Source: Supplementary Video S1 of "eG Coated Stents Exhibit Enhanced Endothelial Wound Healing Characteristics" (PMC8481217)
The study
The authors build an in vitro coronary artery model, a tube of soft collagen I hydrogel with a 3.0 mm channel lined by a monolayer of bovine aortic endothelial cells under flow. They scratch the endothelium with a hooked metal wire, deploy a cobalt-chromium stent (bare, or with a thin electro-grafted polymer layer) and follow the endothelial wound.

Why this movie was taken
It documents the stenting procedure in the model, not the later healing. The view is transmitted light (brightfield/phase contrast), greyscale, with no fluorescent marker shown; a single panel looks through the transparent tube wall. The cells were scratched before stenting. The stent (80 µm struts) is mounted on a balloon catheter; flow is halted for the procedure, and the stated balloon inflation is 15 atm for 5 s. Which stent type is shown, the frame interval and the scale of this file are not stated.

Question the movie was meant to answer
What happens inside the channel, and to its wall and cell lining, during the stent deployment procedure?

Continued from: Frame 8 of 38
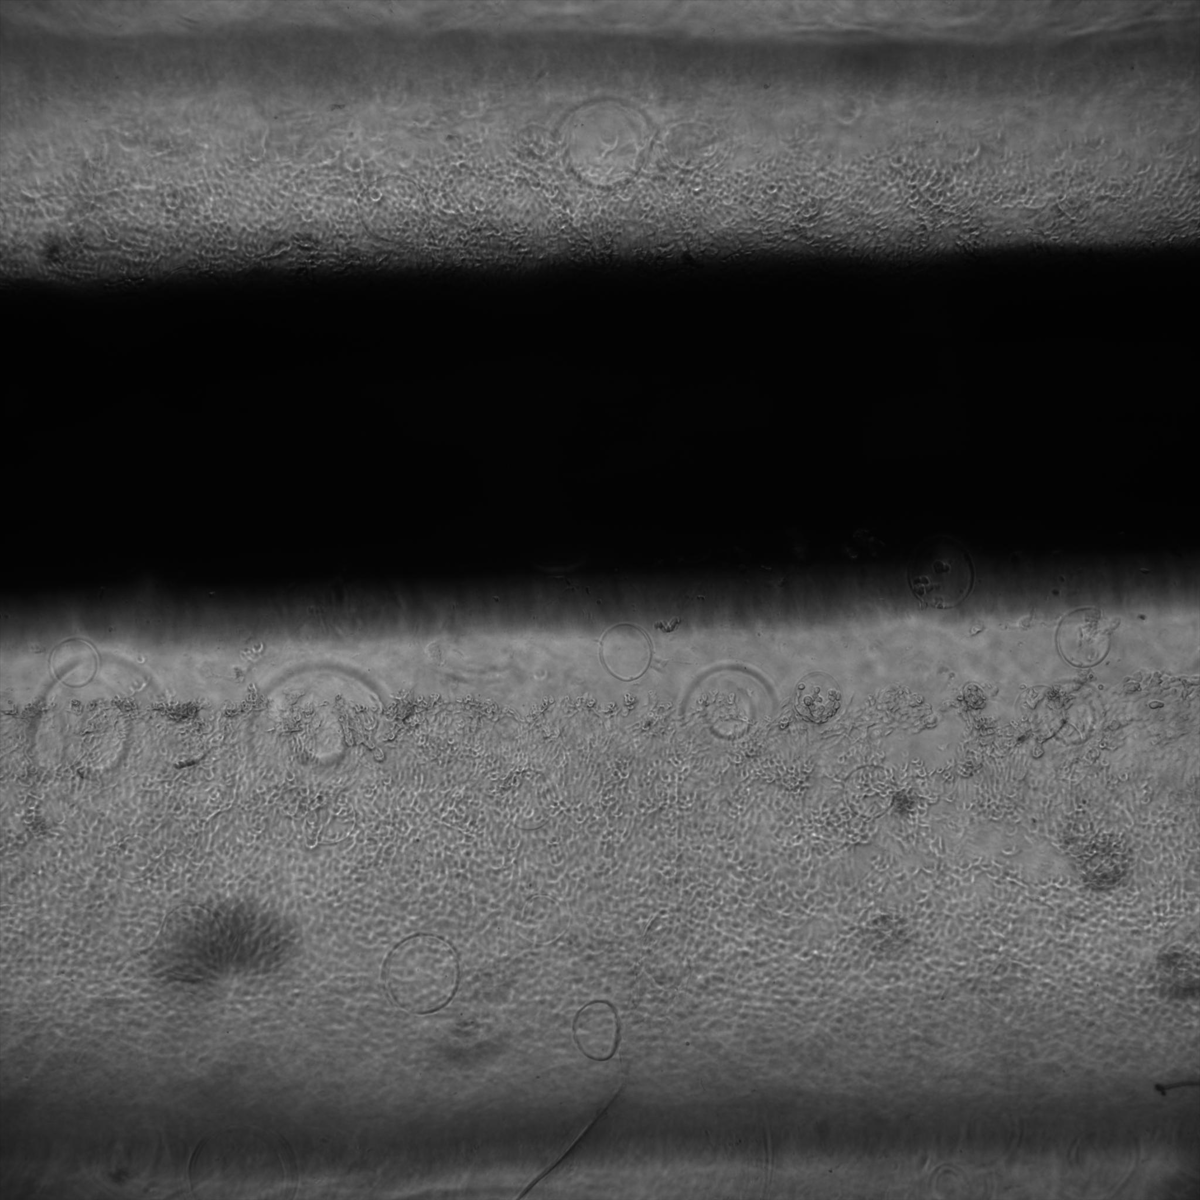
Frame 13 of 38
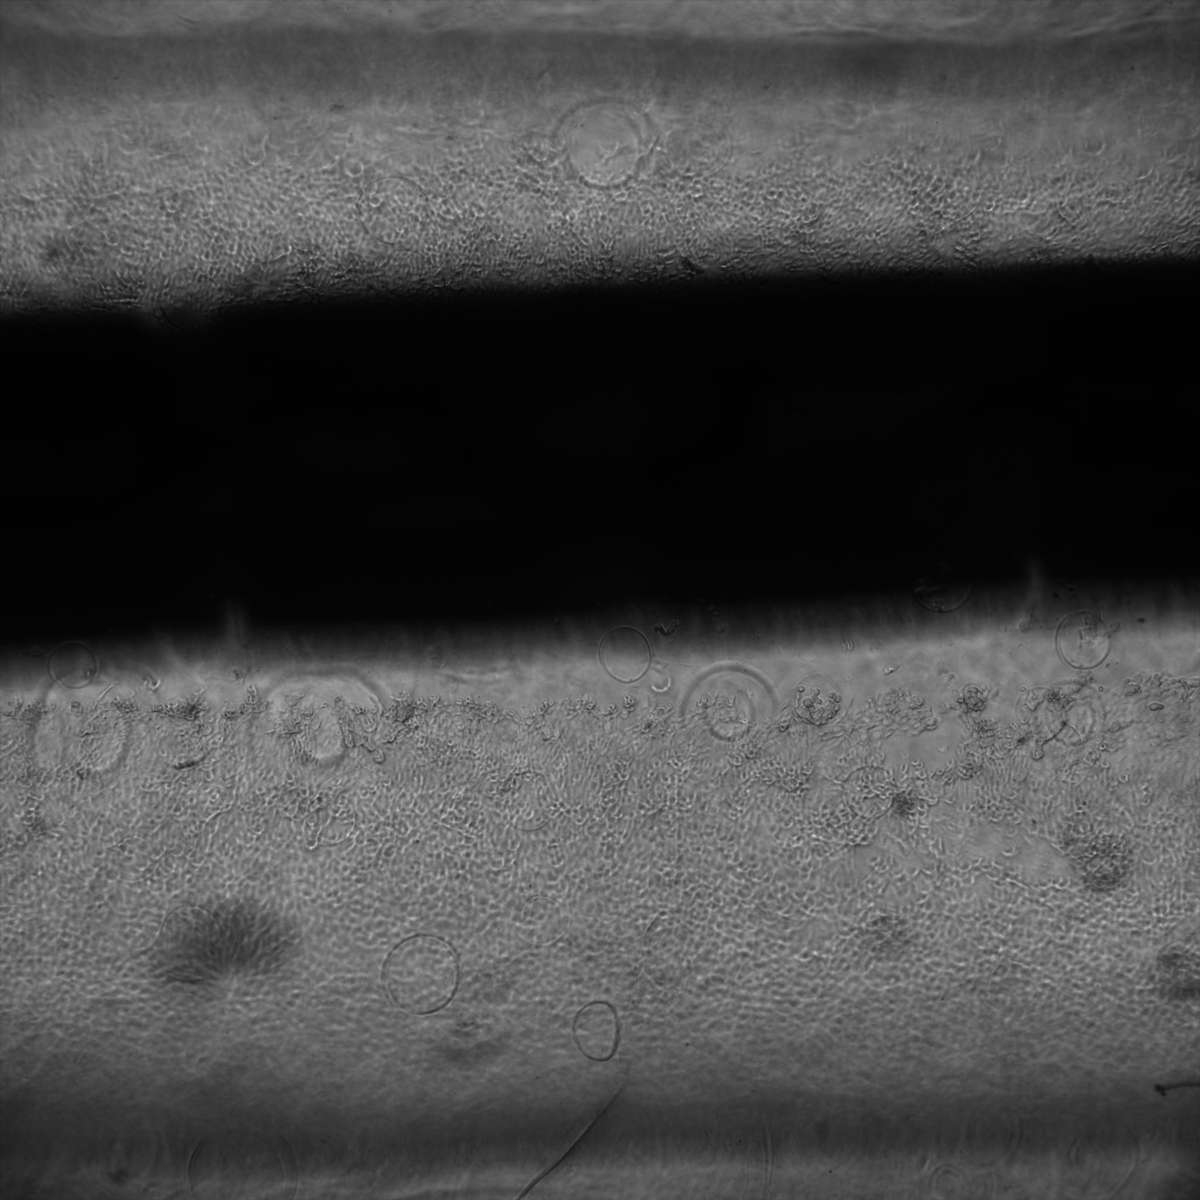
The endothelium rides out another axial push of the unexpanded device, which then nearly stops, probably because the stent is being positioned for inflation. Features on the device edge jump about 0.9 mm along the vessel, then hold almost still. The collagen is not yet loaded: the channel walls keep their spacing and the device is still about 1 mm across.

A rounded bulge travels the same distance as the device and later disappears while the device stays put, supporting a carried air bubble over a rigid strut. Where it had projected over the lining, cells remain cobblestoned, so neither its passage nor the push stripped them visibly. A slight sideways drift and tilt also uncover packed cells on that side.

On the opposite wound margin, the heaped cells keep their places, fitting residual attachment. A small clump on the bare lane disappears early and a similar fragment appears farther along; it may be loose debris carried by displaced medium, though I cannot track it. Cells beneath the device remain unseen.

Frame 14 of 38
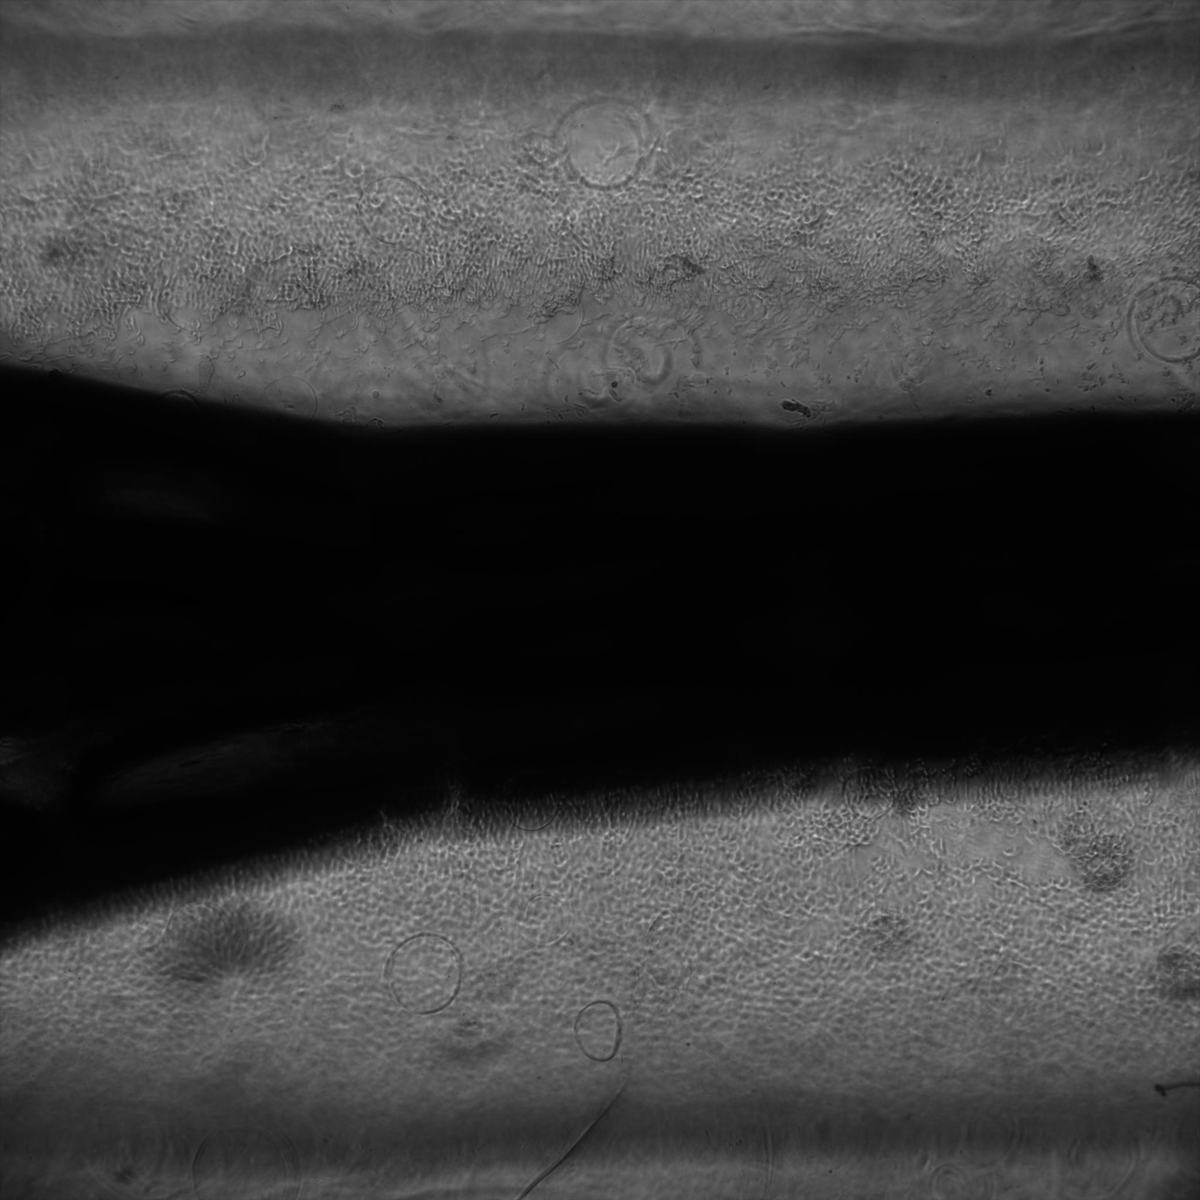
The balloon has probably begun to inflate, opening the stent unevenly, with one end first. The device flares from about 1 mm, nearly its crimped width, to about 1.6 mm at one edge of the view, where faint light now passes through it, as expected if balloon folds or struts are separating. Balloon ends often fill before the middle ("dog-boning"), though an axial slide bringing in an already wider section could contribute. The collagen is still not dilated: the channel walls keep their spacing and gel defects move by 10 µm or so at most.

The device also swings about 0.4 mm toward the opposite endothelial field, covering its heaped wound margin, whose cells can no longer be followed. Beyond the shadow that sheet stays packed, and its patchy gap has not obviously grown. The uncovered side shows an irregular endothelial edge beside matrix with scattered cells, resembling the earlier stripped zone, so I see no clear fresh loss there.

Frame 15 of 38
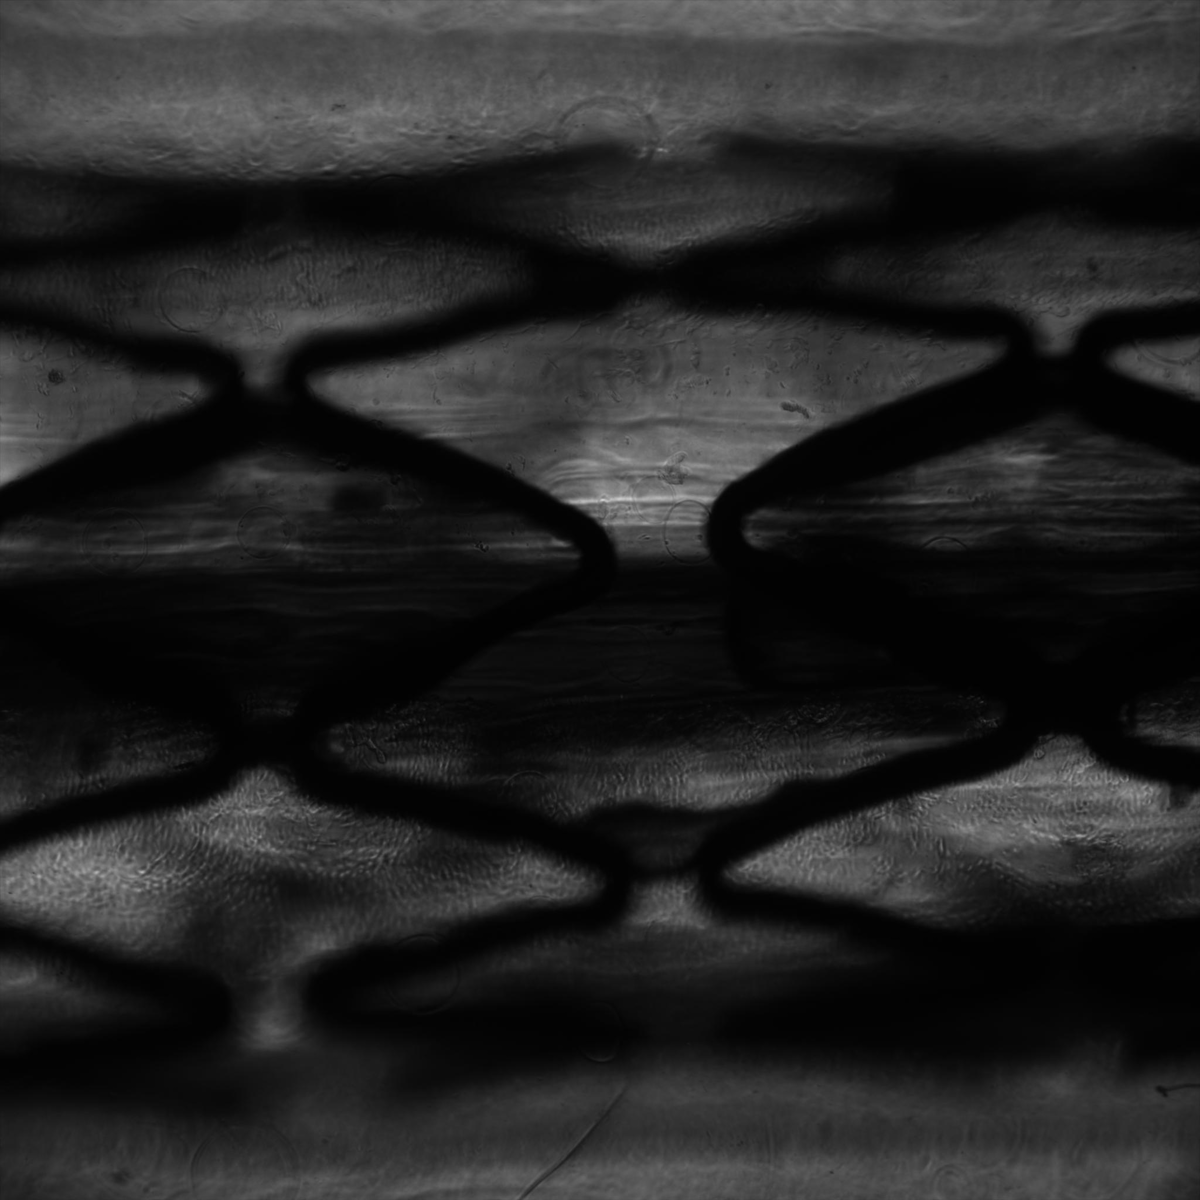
The balloon has now forced the stent open inside the wounded channel. Its metal, which presumably yields plastically and will hold this shape, has become a mesh of diamond cells spanning about 2.6 mm, against 1.0–1.6 mm before. This strongly supports my earlier reading that inflation had begun. Axial streaks and a dark central band between the struts suggest the balloon and catheter are still inside.

The collagen wall shows no clear dilation: the channel borders and gel defects stay almost where they were. Most expansion has therefore gone into taking up free space. Local denting by struts is possible, but this projection cannot show depth.

The lining has not been swept away wholesale. Packed endothelium persists between struts on the better-preserved side, its patchy gap still recognisable, and a small fragment on the bare lane keeps its position. Fairly radial expansion, with little sliding, would explain this. The cells' crosswise streaking is probably optical again. Struts hide the cells directly beneath them, where crushing would be most likely.

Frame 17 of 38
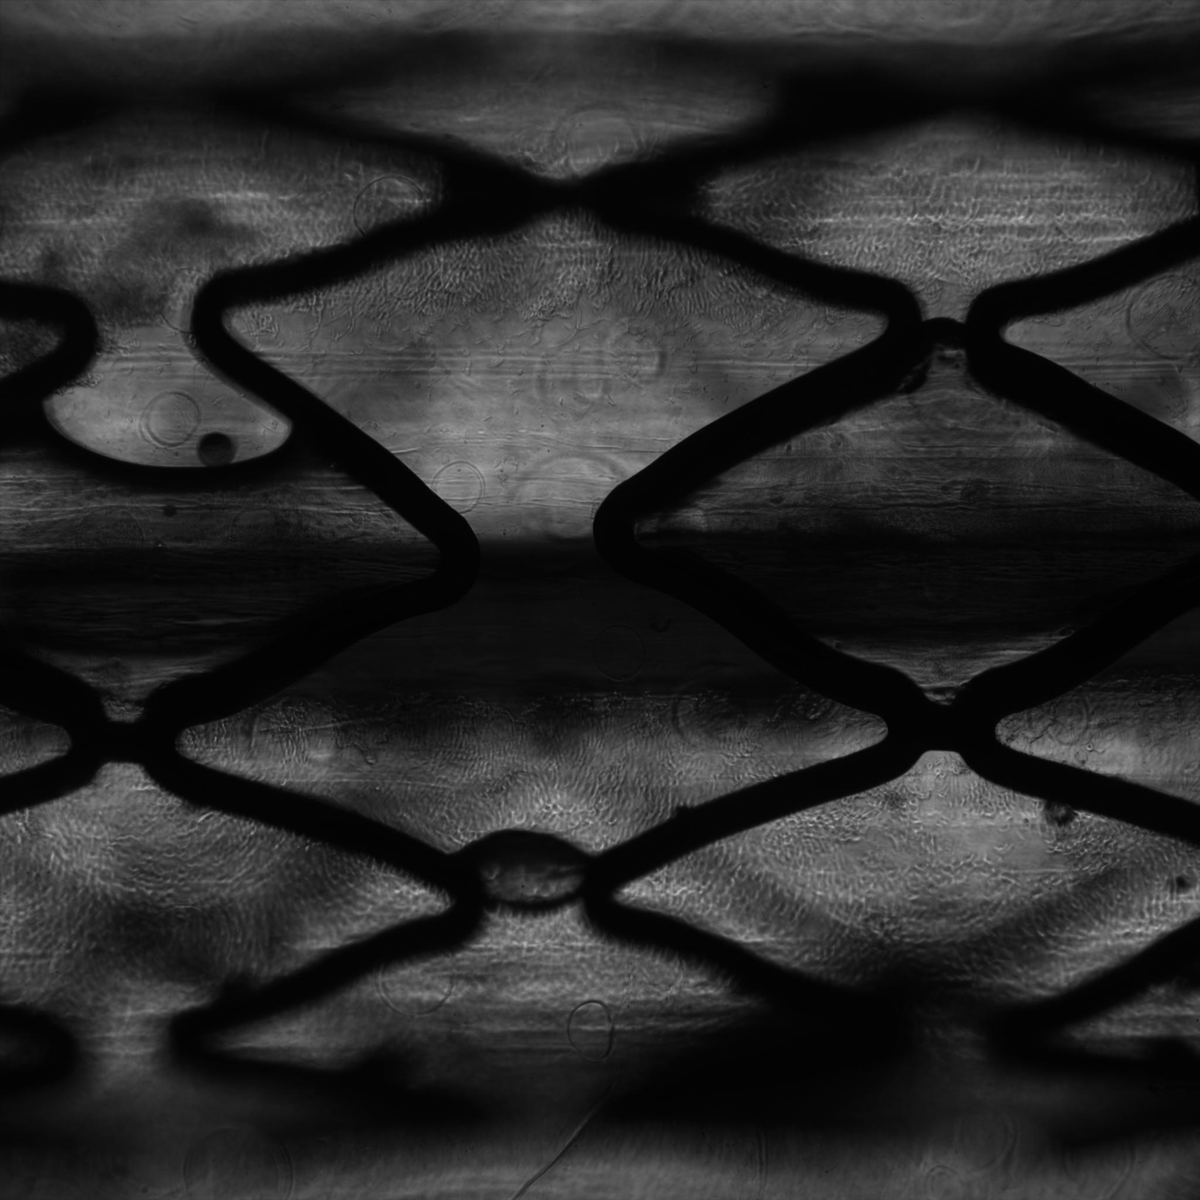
The balloon is still opening the stent, bringing its mesh close to the collagen wall and its lining. The diamond cells gape about 10–15% wider, and the mesh now spans close to the nominal 3 mm channel. Edge struts have probably reached the wall, but gel defects move only slightly, so I see no clear dilation. Local indentation cannot be judged in this projection.

The stent also slid about 0.3 mm axially, correcting my earlier inference of little sliding. Even so, the lining persists. As struts move off the sparse side, packed cells appear behind a ragged wound margin that has kept its place, and the opposite field remains cobblestoned. Either cell–matrix adhesion held, or struts had not yet pressed firmly there. The fragment on the bare lane is now hidden by a strut, not demonstrably lost.

Curved interfaces bridging neighbouring strut crowns have grown, probably trapped air held by surface tension. Whether they touch the cells is unclear.

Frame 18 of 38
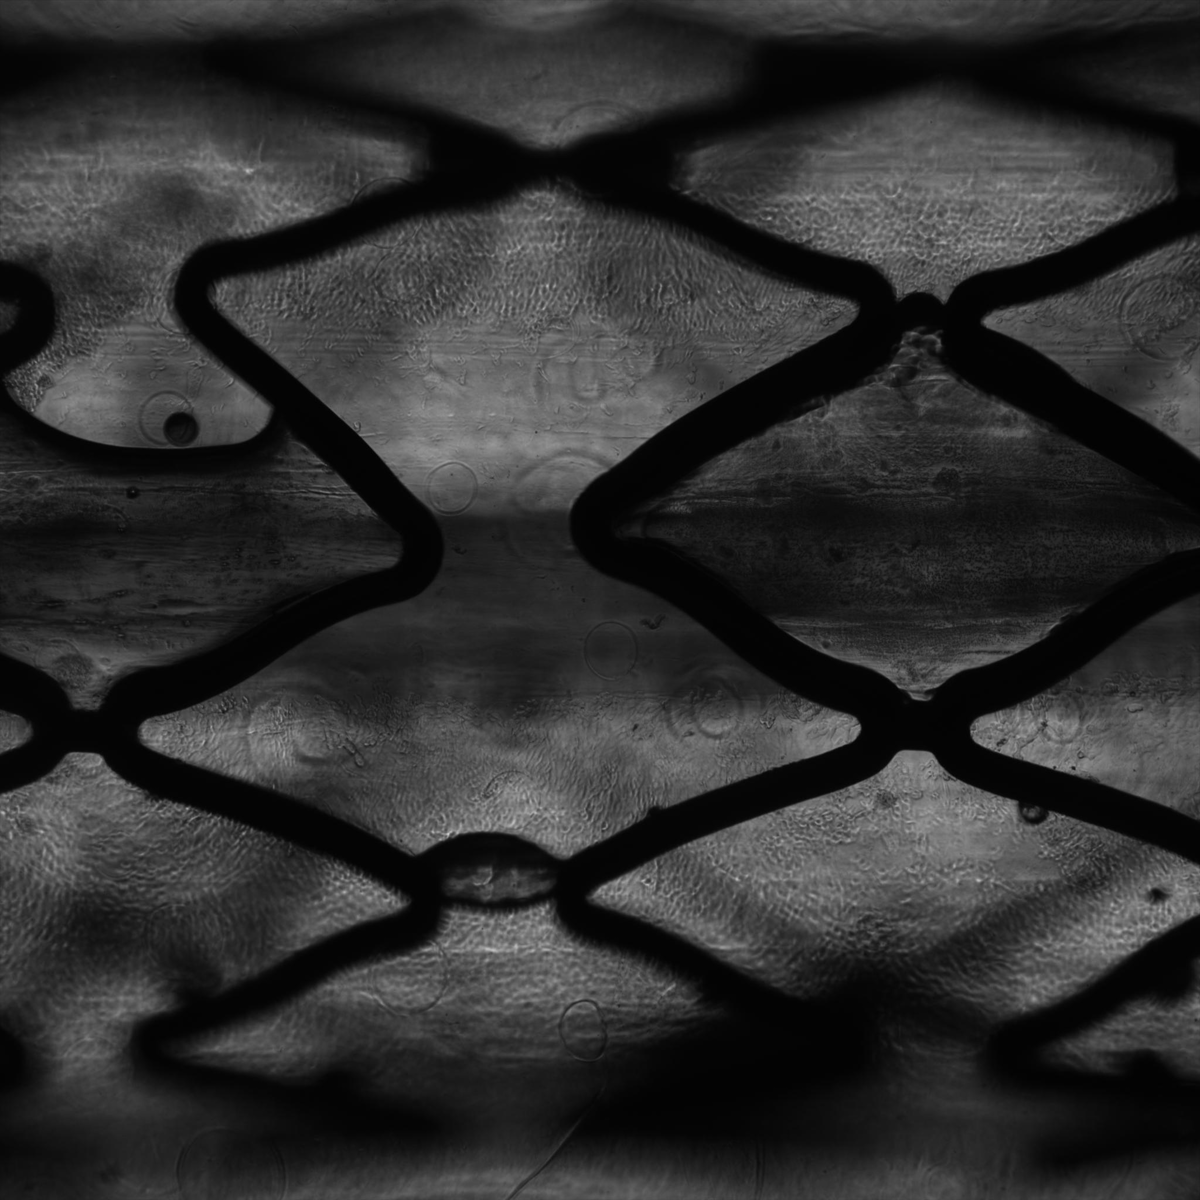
The balloon is still widening the stent, more slowly, and the collagen wall now begins to give. On the sparse side the channel border, straight until now, becomes scalloped: it is pushed out by a few tens of micrometres where strut crowns press and stays back in the gap between them, as expected if the metal loads a soft gel at separate points. On the better-preserved side the border has hardly moved. Across the channel the diamond cells open roughly another 5%, mainly by the row on the sparse side moving outward, while the whole mesh slides just under 0.1 mm along the axis. Gel defects shift about 20–30 µm in the same direction, which could be slight frictional drag or movement of the whole gel.

The central dark band becomes more transparent, probably as balloon folds flatten out, revealing matrix and a few fragments beneath it. On both sides packed cells persist between struts, and the ragged wound margin and scattered elongated cells on the sparse side remain in place, so neither the slide nor the first bulging of the wall visibly scrapes them away. A rumpled clump beside one strut connector is clearer and may be cells caught on the metal, or simply bubbles. The curved interfaces travel with the mesh, supporting trapped air pinned to struts. Cells under the metal remain hidden.

